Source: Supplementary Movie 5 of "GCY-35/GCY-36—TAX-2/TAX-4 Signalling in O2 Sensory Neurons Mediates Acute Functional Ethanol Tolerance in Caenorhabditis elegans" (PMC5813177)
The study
The authors film Caenorhabditis elegans crawling on agar with or without ethanol, and use mutants, calcium imaging and chemogenetics to ask whether oxygen-sensing neurons and a cGMP signalling pathway play a part in how worms respond to ethanol over time.

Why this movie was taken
It is one of a set of treated and untreated recordings of several strains. This one shows young adult npr-1(ad609); gcy-35(ok769) double mutants on food-free agar with 500 mM ethanol, after 30 min without food. gcy-35 encodes a soluble guanylate cyclase subunit. Single-panel greyscale stereomicroscope view, no fluorescent marker. Worms are confined by a filter-paper ring soaked in copper sulphate (the dark border; stated inner diameter 1.5 cm). The ring looks oval, so the image may be stretched. The methods give 1 frame per second for 2 min; playback is 10 times real speed. Recordings began 10 or 30 min after ethanol exposure; which applies here is not stated. No clock or scale bar is visible in the frames supplied.

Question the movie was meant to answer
How do worms of this genotype move while exposed to ethanol?

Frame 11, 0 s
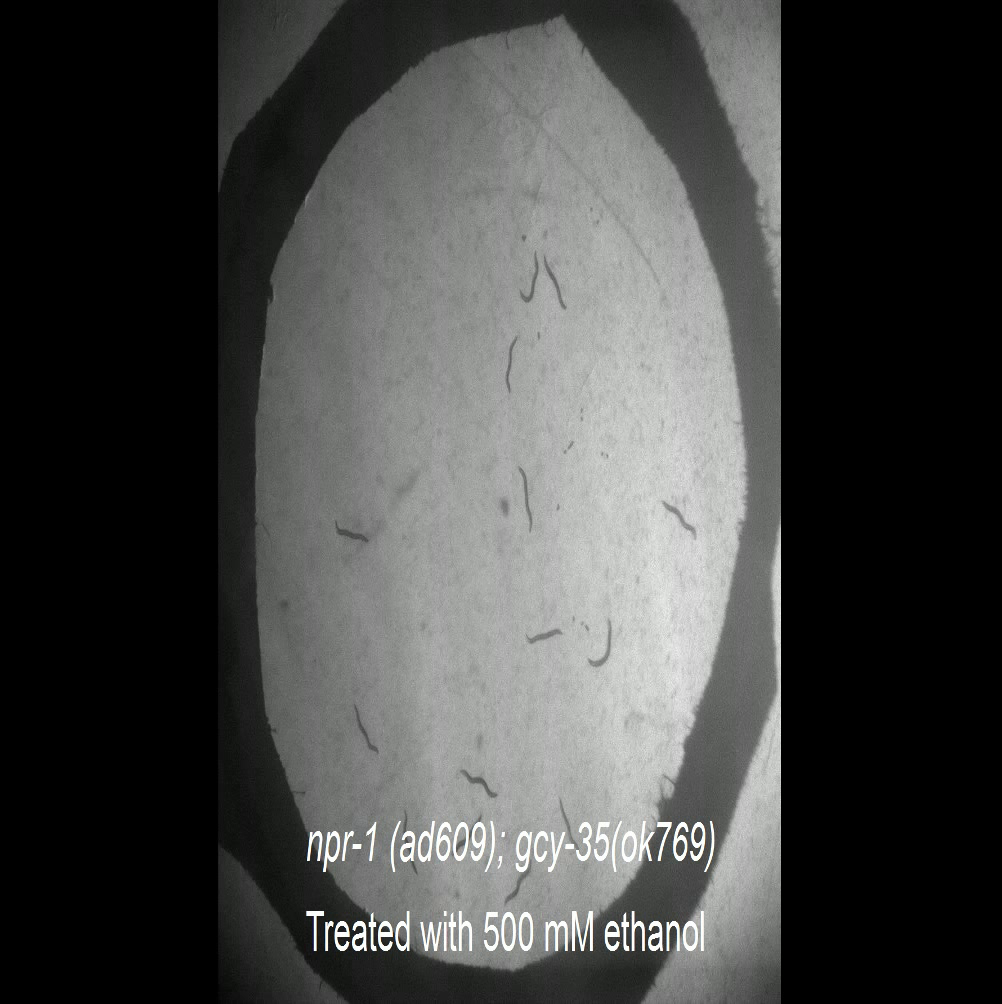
About a dozen young adult worms share this arena, each driving itself with a wave of body bends: cholinergic motor neurons contract muscle on one side while GABAergic neurons relax the other. Sensory neurons set how hard that circuit is driven. From other work, NPR-1, a neuropeptide receptor, restrains the RMG hub neurons. Without it, the oxygen sensors URX, AQR and PQR strongly promote fast movement; in them GCY-35, with GCY-36, makes cGMP that opens TAX-2/TAX-4 channels. Ethanol opposes locomotion, largely by opening SLO-1 potassium channels and quieting neurons, yet worms partly recover during exposure, and npr-1 mutants are known to recover faster. Removing gcy-35 as well asks whether that recovery needs oxygen-evoked cGMP signalling.

The worms are scattered singly or in loose pairs inside the copper barrier. Most hold shallow bends, several are nearly straight, a few keep a clearer S-shaped wave, and one is hooked into a J. Such weak bending would fit ethanol-depressed motor output, but vertical stretching of the image flattens bends in worms lying lengthwise. The retained curves show that muscle tone is not lost everywhere. One frame cannot separate slow crawling from immobility, and only untreated and npr-1 single-mutant recordings could assign any slowness to ethanol or genotype.

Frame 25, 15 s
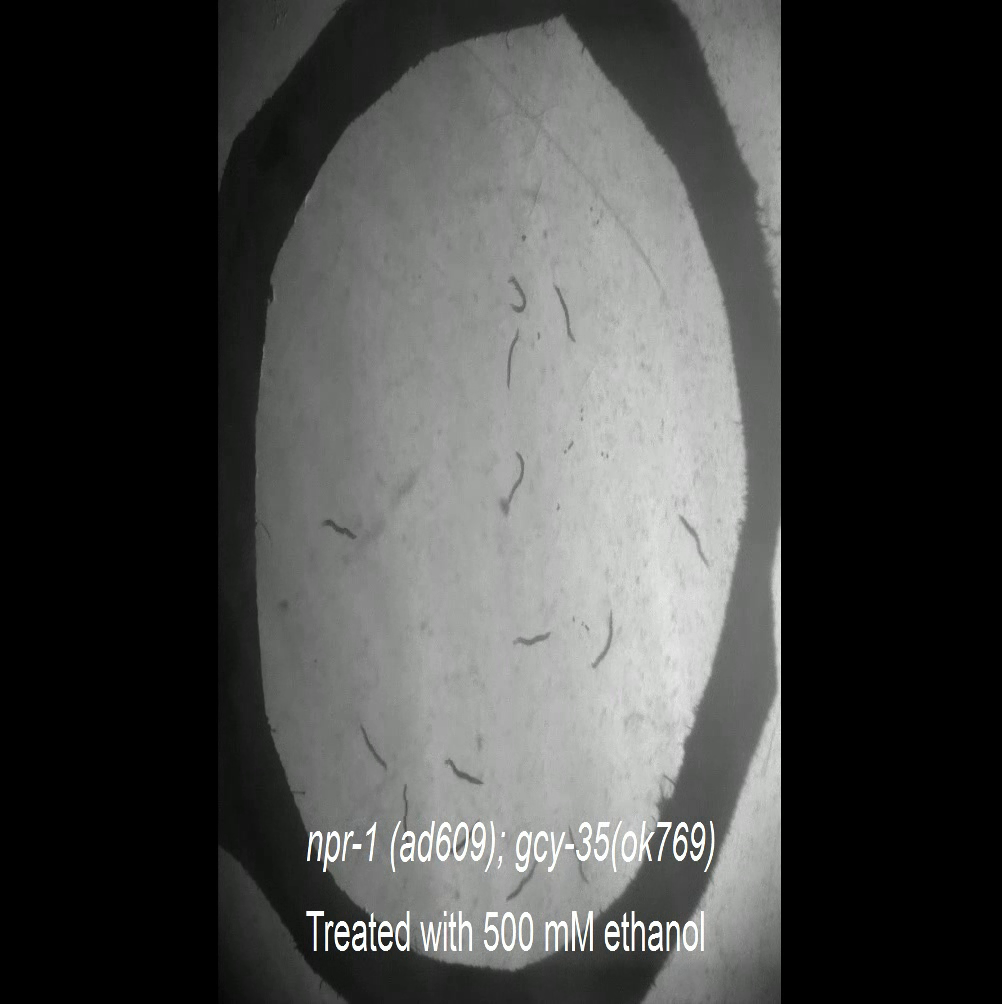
The motor circuit is still working under ethanol, but it propels the worms slowly and unevenly. Most travel only about a third to half a body length in 15 s, while the worm below the top pair hardly moves. In the study's untreated recording of the same genotype, worms typically cover a whole body length in roughly 6 to 10 s, so weak drive to motor neurons under ethanol is likely.

The central worm shows that command switching survives and that full-speed movement is still possible: between about 3 and 8 s it slides one way at up to about 0.15 mm/s, within the untreated range. Its lower end then hooks to the side and leads it slowly back on a new heading. This looks like a reversal and turn, in which AVA-class command neurons normally engage backward motor neurons before forward drive resumes, but its head is not resolved. The left worm of the top pair folds from a J through deep bends into a tight hook with little net travel, so muscles can contract strongly. The J-shaped worm farther down opens its hook almost in place. Depression therefore looks partial, and these frames cannot say what GCY-35 loss contributes.

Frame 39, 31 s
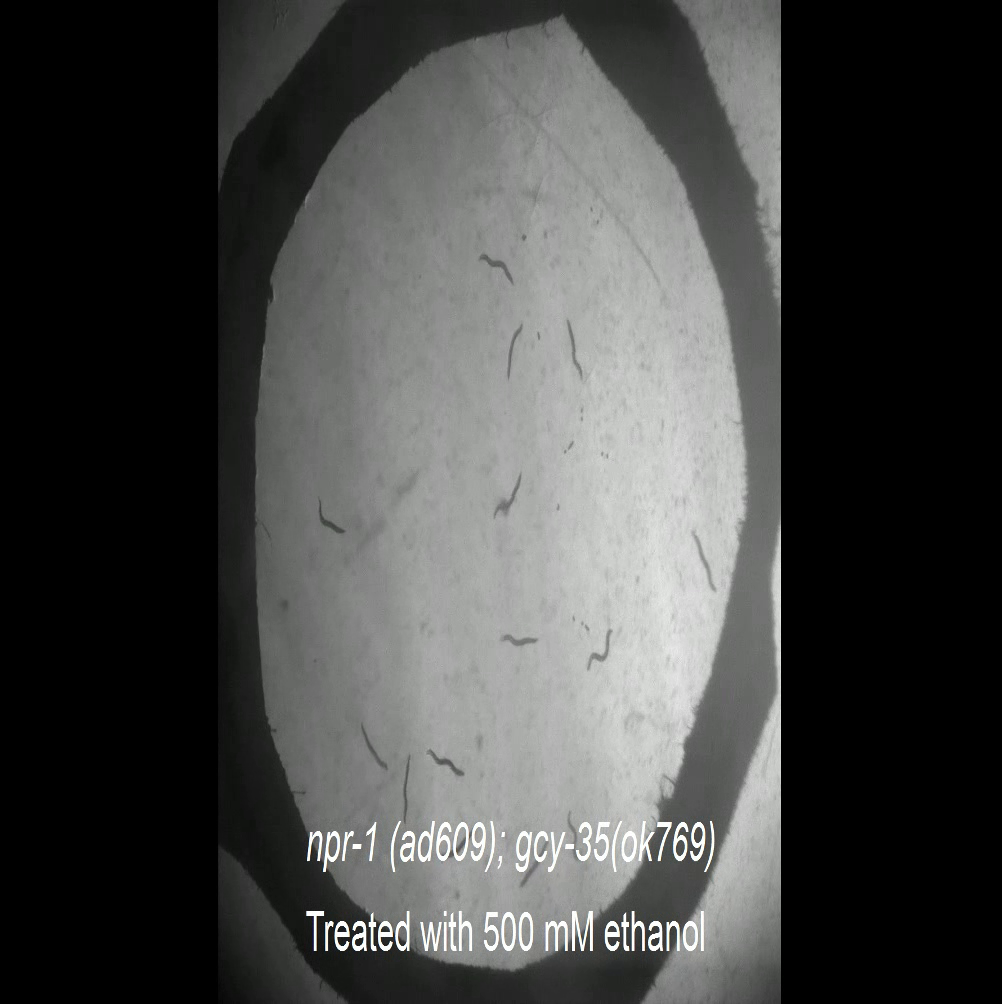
The motor circuit still sets pace and direction separately in each worm, with no clear group-wide change. The hooked worm of the top pair unfolds through an S and crawls off on a new heading, so its deep bend now reads as part of a completed reorientation, resembling an omega turn, rather than a failure to relax. Other worms advance from a fraction to a little over half a body length, while the one below the pair and the lower-left one barely shift.

The former J-shaped worm repeatedly bends and straightens its lower end with little net travel. By 31 s it forms a sharp S. Its muscles can contract and relax, but the bends rarely become effective propulsion, perhaps because ethanol weakens the spread of bends along the body more than local bending. Which end is the head cannot be told while it gains no ground, and spontaneous pausing or searching could look similar. Such variation within one genotype and treatment also limits what individual worms can say about GCY-35.

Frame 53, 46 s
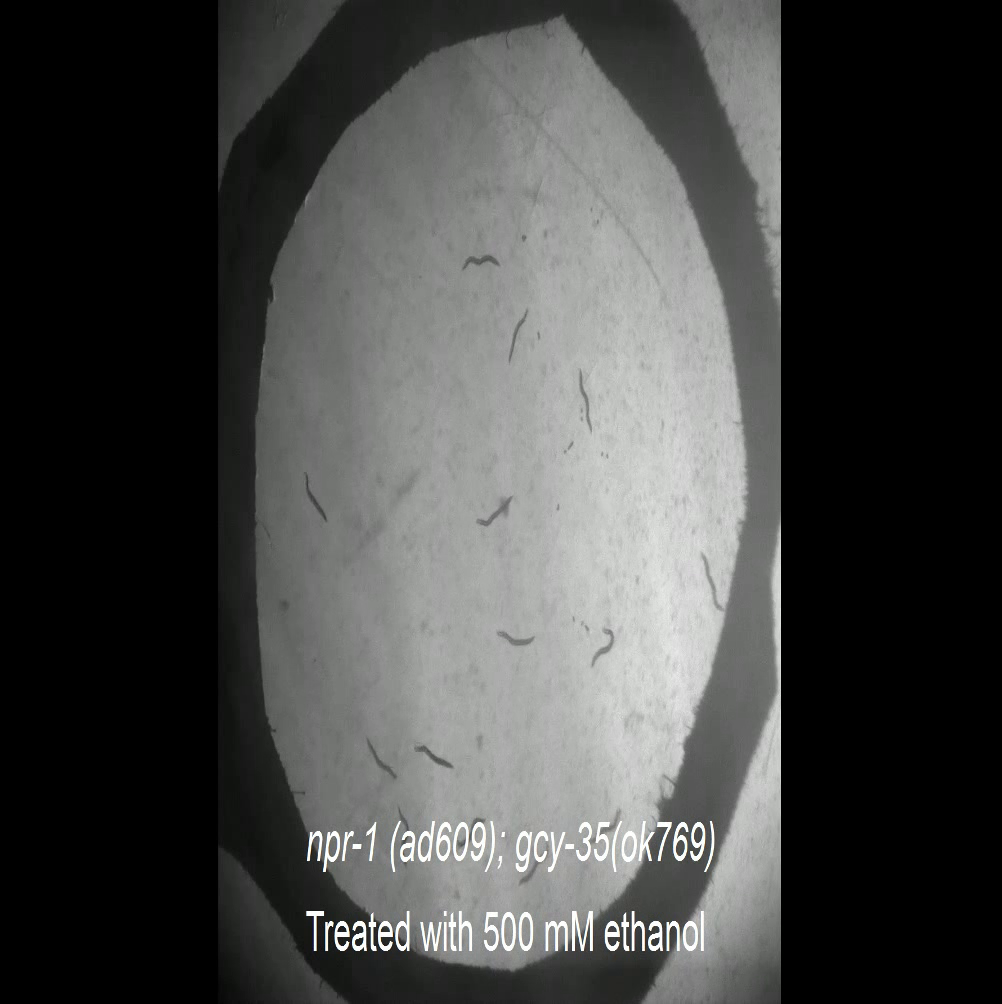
The locomotor circuit is still active in most worms, but its power differs widely and nothing suggests group-wide recovery. The right worm of the upper pair and the long straight one near the genotype label each glide almost a body length with shallow bends. Scaled to the ring, that is about 0.05 mm/s, still well below the roughly 0.1 to 0.16 mm/s typical of the study's untreated recording of this genotype. Others cover about half a length or less. The worm near the right edge creeps until its leading end is close to the copper barrier.

Bending and travel remain uncoupled in two neighbours. The lower central worm flexes from nearly straight through a W to a shallow U almost in place, and the S-shaped worm straightens, then curls its upper end into a hook. Both ends of the second worm have now bent strongly, so neither can be named the head. Probably the bends fail to spread as a sustained wave, through ethanol-weakened motor drive or competing forward and backward commands; GCY-35's contribution remains unresolved.

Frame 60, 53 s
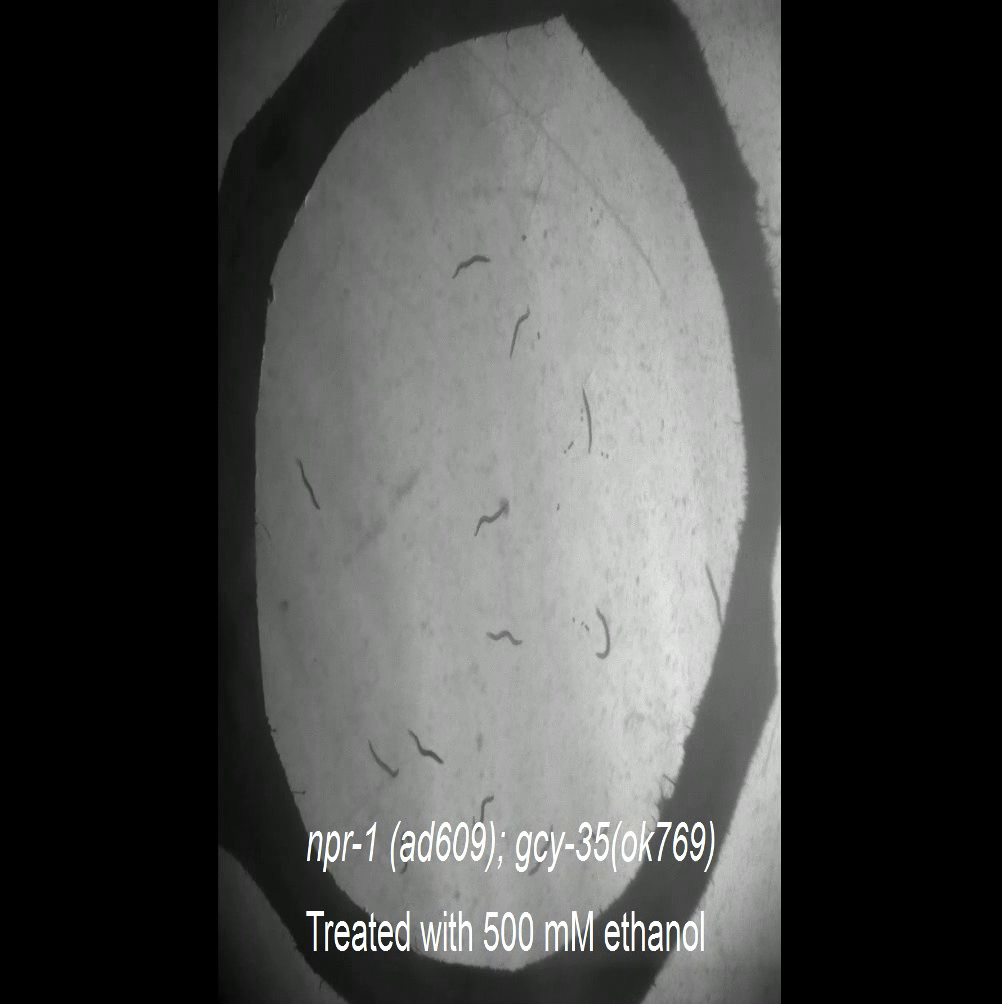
Both worms whose bends had seemed not to produce travel now send curvature along the body and make headway, so the failure I noted at 46 s was temporary. In the lower central worm, the left end starts a new bend and leads the animal about a third of a body length. The crest stays nearly fixed on the agar as the body passes through it, so propulsion is efficient, with little slip. Its neighbour uncurls its upper hook and extends that end, while its bend shifts toward the lower end, turning the S into a J. Probably forward or backward drive has become dominant, letting motor neurons and stretch feedback carry each bend onward.

Elsewhere, the left-side and upper-right worms also cover a quarter to a third of a length, about 0.04 mm/s for the latter, while others barely shift. The right-edge worm reaches the copper barrier without a visible reversal; copper normally drives avoidance through ASH, but contact is unclear. Intermittent drive fits partial ethanol depression, without isolating GCY-35's contribution.

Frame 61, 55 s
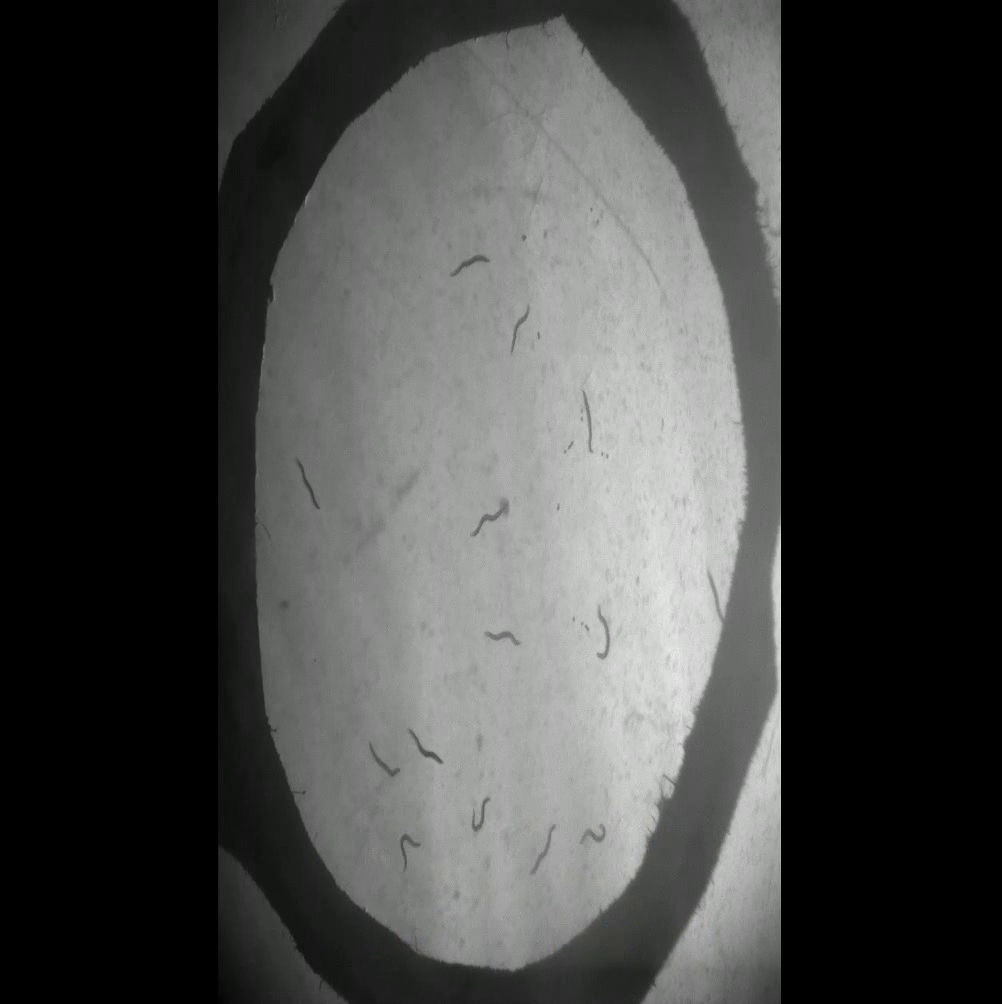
The motor circuit's state hardly changes over this single step of about 1 s: most worms creep a twentieth of a body length or less, with their bends nearly intact. The central worm and the upper one of the earlier pair slide slightly along their existing curves, and the lower central worm keeps edging in its 53 s direction. So short a step fits weak drive under ethanol but cannot test it.

The four worms low in the arena are newly clear only because the caption has gone; they did not arrive or suddenly become active. They bring the count to about 14, slightly above my first estimate. Three hold deep curves, a U, a sharp hook and a tight S, so strong body-wall muscle contraction persists in several animals. These may be turns, perhaps near the aversive copper, but a single clear view cannot show whether the bends are travelling or held.

At the right edge, the trailing end of the worm advances while its leading end stays at the barrier, still without a visible reversal.

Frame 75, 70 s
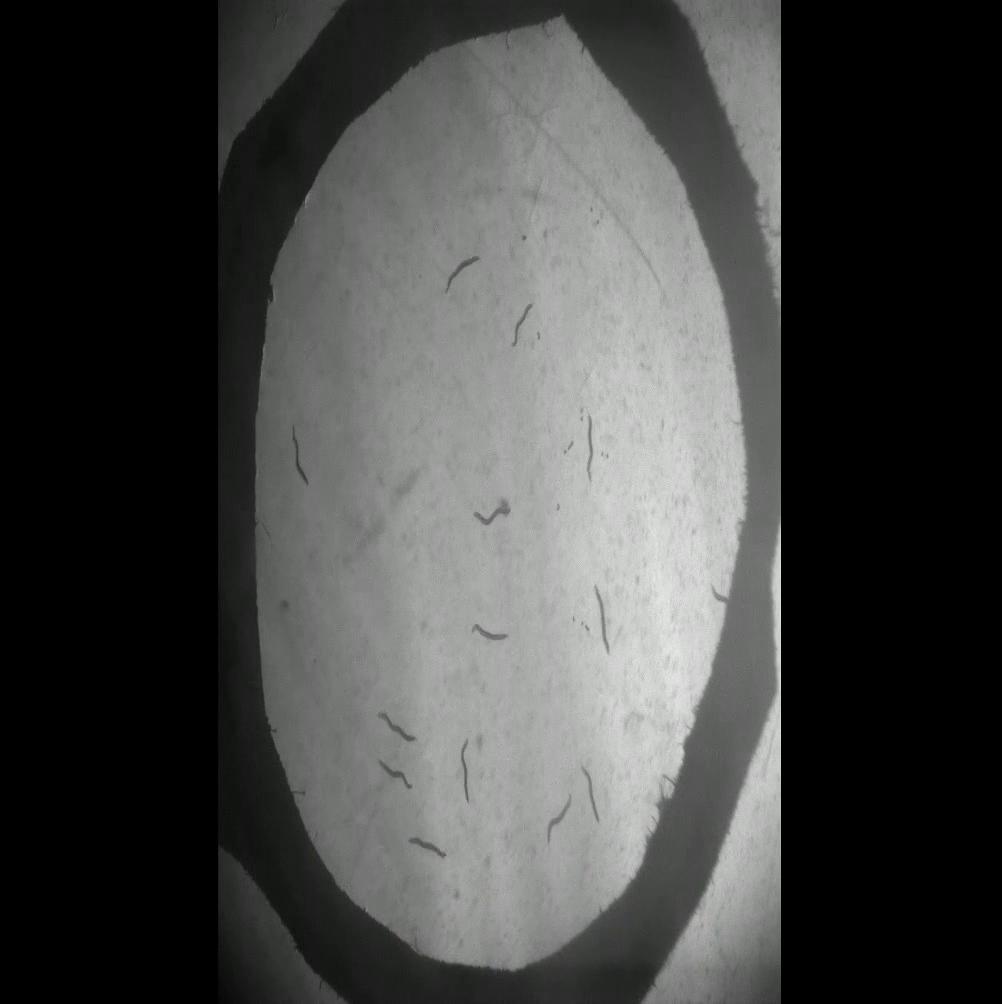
The low worms' deep bends were transient: three animals relax them within seconds, so the turning program still runs under ethanol. The U-shaped worm and its tight-S neighbour uncoil mainly between 57 and 62 s, straighten and head inward, then creep more slowly. The hooked worm unfolds into shallow waves with less travel. In the first two, this supports completed omega-like turns, which in other work use SMD and RIV head motor neurons before forward drive resumes. Copper sensed by ASH may have triggered them, but their onset was not clearly seen. Fast uncoiling followed by slow crawling suggests that ethanol limits sustained drive more than turning, although uncoiling partly reflects muscle relaxation.

At the right edge, one worm continues into the copper border until about half of its body has disappeared beneath or onto it. It has led with the same end for over a minute, so that end is probably the head. Reduced avoidance is possible, but so is imperfect contact with copper.

Elsewhere, the right-hand one of two lower-left neighbours covers almost a body length, about 0.06 mm/s, the former J-shaped worm straightens and advances about a quarter of a length, and the worm below the upper pair barely moves. GCY-35's contribution remains unresolved.

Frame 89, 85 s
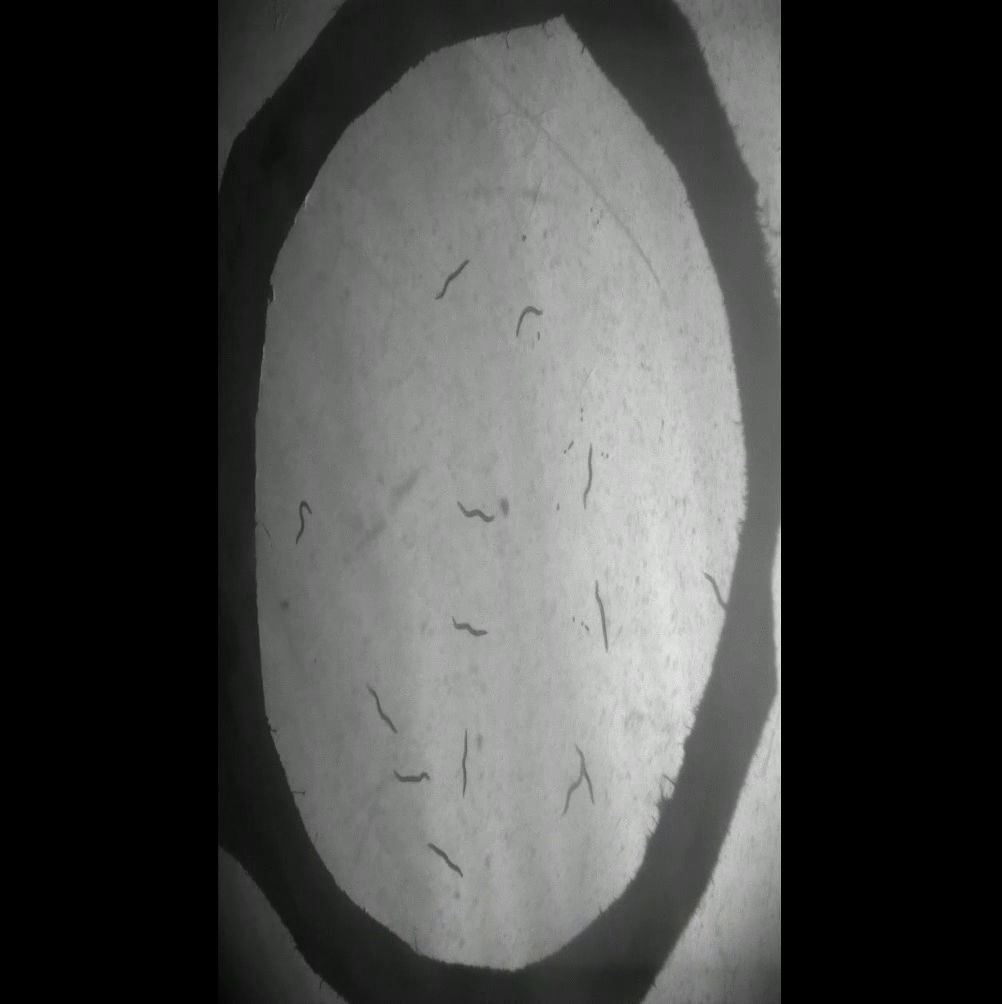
Two worms now reverse, and both start faster than these worms usually crawl, so the backward circuit is spared more than sustained crawling. At the copper border, the worm backs out: at about 71 to 73 s roughly a third of its body emerges in some 2 s, and by 85 s most of it shows, with one end still at the barrier. Delayed avoidance therefore fits better than lost avoidance. ASH sensing of copper, driving AVA and backward motor neurons, is the likely route, although a spontaneous reversal is possible.

The left-side worm, which had crept toward its upper end since 0 s, stops and then backs up from about 74 s at up to 0.11 mm/s, covering most of a body length. By 83 to 85 s the end that used to lead curls into a hook. That end is probably the head, making this a reversal ending in a turn. In other work, 400 mM ethanol slowed basal crawling yet raised the speed of tap-evoked reversals (PMC12157217).

The worm below the upper pair bends one end into a hook by 75 s and holds it, gaining little ground. The lower central worm advances over half a length, while the long worm to its right barely moves. Two lower-right worms have just come into contact. Drive remains intermittent; GCY-35's contribution is unresolved.

